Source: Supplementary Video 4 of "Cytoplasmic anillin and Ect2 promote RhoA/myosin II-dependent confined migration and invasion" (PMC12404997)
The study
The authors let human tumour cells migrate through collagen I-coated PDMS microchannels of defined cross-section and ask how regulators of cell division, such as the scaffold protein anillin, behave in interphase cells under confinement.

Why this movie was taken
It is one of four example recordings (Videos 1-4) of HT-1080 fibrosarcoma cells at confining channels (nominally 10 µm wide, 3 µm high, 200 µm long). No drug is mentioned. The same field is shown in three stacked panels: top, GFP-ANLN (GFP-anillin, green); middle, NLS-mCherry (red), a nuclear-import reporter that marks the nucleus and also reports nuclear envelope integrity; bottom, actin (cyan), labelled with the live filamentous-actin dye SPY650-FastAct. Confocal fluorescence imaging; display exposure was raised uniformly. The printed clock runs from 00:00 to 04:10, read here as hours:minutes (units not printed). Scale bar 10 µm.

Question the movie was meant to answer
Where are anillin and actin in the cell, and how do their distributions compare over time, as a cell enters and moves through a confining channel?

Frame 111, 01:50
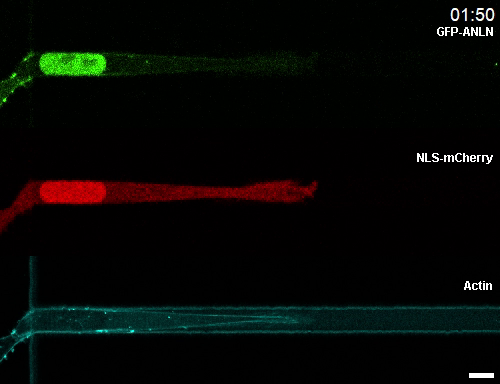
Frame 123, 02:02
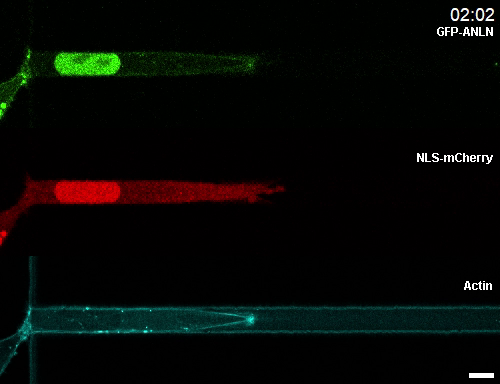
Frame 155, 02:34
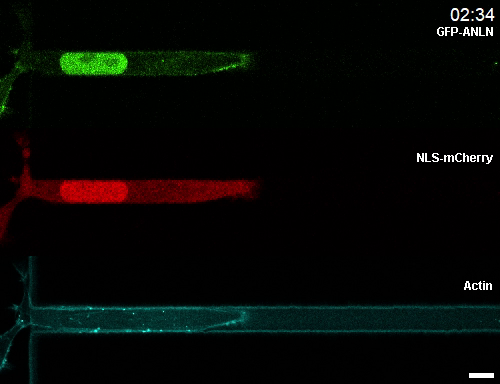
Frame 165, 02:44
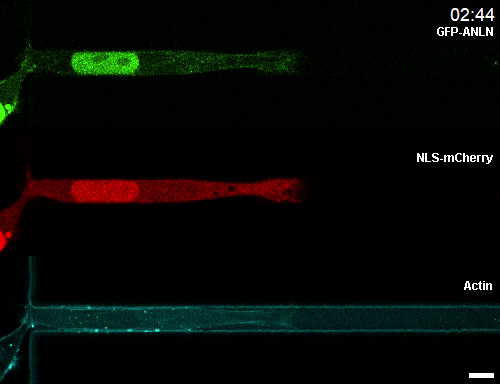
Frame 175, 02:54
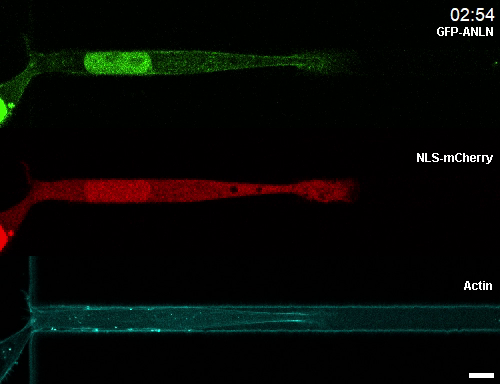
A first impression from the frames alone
One nuclear corner repeatedly forms a bump that is lost at rupture, like a reusable relief valve. Frames: a small anillin-containing bump recurs at the same leading corner (01:40–01:46, 01:52–01:54, 02:18, 02:38, 02:46, 02:52, 02:56, 03:02, 03:26, 03:56 and later). Its shrinkage or collapse accompanies most NLS-mCherry shifts. Established: blebs at lamina-weak sites are common rupture points. Unusual here are the many cycles at one place and the roughly 4–8 min spacing during 02:38–03:04. Inference: the patched site stays weaker than the rest, so the nucleus vents at one location instead of tearing elsewhere.

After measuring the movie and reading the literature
Squeezed nucleus repeatedly bulges at one front corner
In one cancer cell crawling through a narrow channel, a small bubble swells at the same front corner of the nucleus and fades or shrinks at most of the moments when the nucleus leaks, then fills again.

First, what cannot be tested: no movie carries a lamina, envelope or repair marker, so where the nucleus tears, why that spot is weak, and whether leaking there protects the rest are all untested. The count below is one cell.

The observation is real. A small round protrusion comes and goes at the lower front corner of the nucleus from 01:34. It holds both GFP-anillin and the soluble nuclear reporter, so it is a nuclear bleb, not a cytoplasmic anillin spot. It scored in 39 of 80 time points; three control corners scored none.

It is tied to leakage. Of 11 abrupt falls in nuclear-to-cytoplasmic NLS-mCherry, 10 followed a bleb and 10 came with its loss or shrinkage. Up to 03:06 this is clearly more than chance (6 of 7 falls, blebs in 11 of 48 time points, p = 0.0002). Later a bleb is nearly always present, so only its size is informative; it drops at the three large leaks and regrows with recovery. Exceptions: three bleb losses without clear leakage, one fall without loss, and a slow leak at 02:20-02:30 with no bleb. The 4-8 min spacing lies near the 2-min sampling limit.

Three of five other movies show a bleb at one leading site, two with repeated fading (Videos 6 and 11). But in Video 6 the bleb's edge stayed put in 14 of 15 N/C falls. So 'collapse' is probably too strong: the bleb may empty and become invisible while its membrane remains.

The best reading is ordinary nuclear blebbing at a spot that probably reopens (about 80%); a useful relief valve is speculation (about 15%).

The source paper says that confinement causes nuclear blebbing leading to rupture, plots repeated rupture and repair, and its closing schematic draws a front nuclear bleb opening and releasing anillin. I found no analysis of reuse of one site. Elsewhere, PMC13761373 already reports several ruptures in the same bleb and calls blebs a persistent rupture site. What remains is a new example: minute-scale fading and refilling of a front-corner bleb in a cell migrating under confinement. A shift from transient to lasting bleb is suggestive only, since fractional loss did not differ (p = 0.16).

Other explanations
1. The bleb empties but its membrane stays in place, becoming invisible to soluble markers, instead of collapsing: about 60% for the early complete losses. For: Video 6 edge stays put through N/C falls; in Video 11 the blebs dim in place. Against: in the late main-movie cycles the detected bright area itself shrinks, though thresholded area also falls when a bleb dims.
2. The tear lies elsewhere and the bleb merely deflates: about 20%; no rupture-site marker.
3. The nucleus rolls or shifts focus in a single confocal slice: about 10%. Position wanders by up to about 2 µm; against, timing coincides with leakage.
4. Contrast: brighter cytoplasm hides the red bump: about 5%. Signals are normalised and the green bump fades while cytoplasmic GFP barely changes at the step (33 to 39 at 02:38-02:40). But the red upper-corner control also correlated with N/C (0.51), so part of the red signal is contrast.
5. Separate cytoplasmic anillin foci: under 5%; NLS-mCherry fills the same protrusion.
6. Noise or repeated frames: under 2%; pairs removed, control corners empty.

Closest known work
PMC13761373, 'Nuclear blebs are rupture-prone plastic deformations' (opened), is nearest. Same: NLS-GFP time-lapse of several ruptures in the same bleb (2.2 per bleb in wild-type MEFs, 4.6 with VPA); blebs are 'a persistent site of nuclear rupture'; bleb usually precedes rupture, also in HT1080. Left as new: a channel-migrating cell, minute-scale fading and refilling at a front corner in step with N/C. Differs: their blebs last hours (13.1 h in HT1080).
PMC12404997, source paper (opened): repeated ruptures, and a schematic of a front bleb opening.
Abstracts only: PMC12669966 (lamin B1 loss in ruptured blebs), PMC9617480 (lamin C, BAF, cGAS at rupture sites), PMC8928808 (high curvature dilutes lamin B and favours rupture), PMC12583611 and PMC12933115 (rupture in confined migration).
The source's reference 17-type work on nuclear influx and blebbing in confinement (JCB 2019) was searched for but not retrieved; overlap untested.

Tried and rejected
First front-finding gave false jumps and was replaced by a fit on bump-free rows. Otsu segmentation merged cytoplasm at low N/C. Circular-shift tests were mixed: red lower corner 0.72 (no shift as high) but red upper control 0.51; green lower 0.46 against upper 0.06; green after 03:14 only 0.18 (5 of 25 shifts as high). Pooled '10 of 11' is weak evidence for the late period (p = 0.75). The idea that the bleb retracts at each leak failed in Video 6: edge steady in 14 of 15 falls, normalised brightness down in only 10 of 15 (noisy measure). The elastic-to-lasting switch failed on fractional loss (p = 0.16). Automatic segmentation of Video 11 failed at low-contrast frames, so that movie is judged by eye.

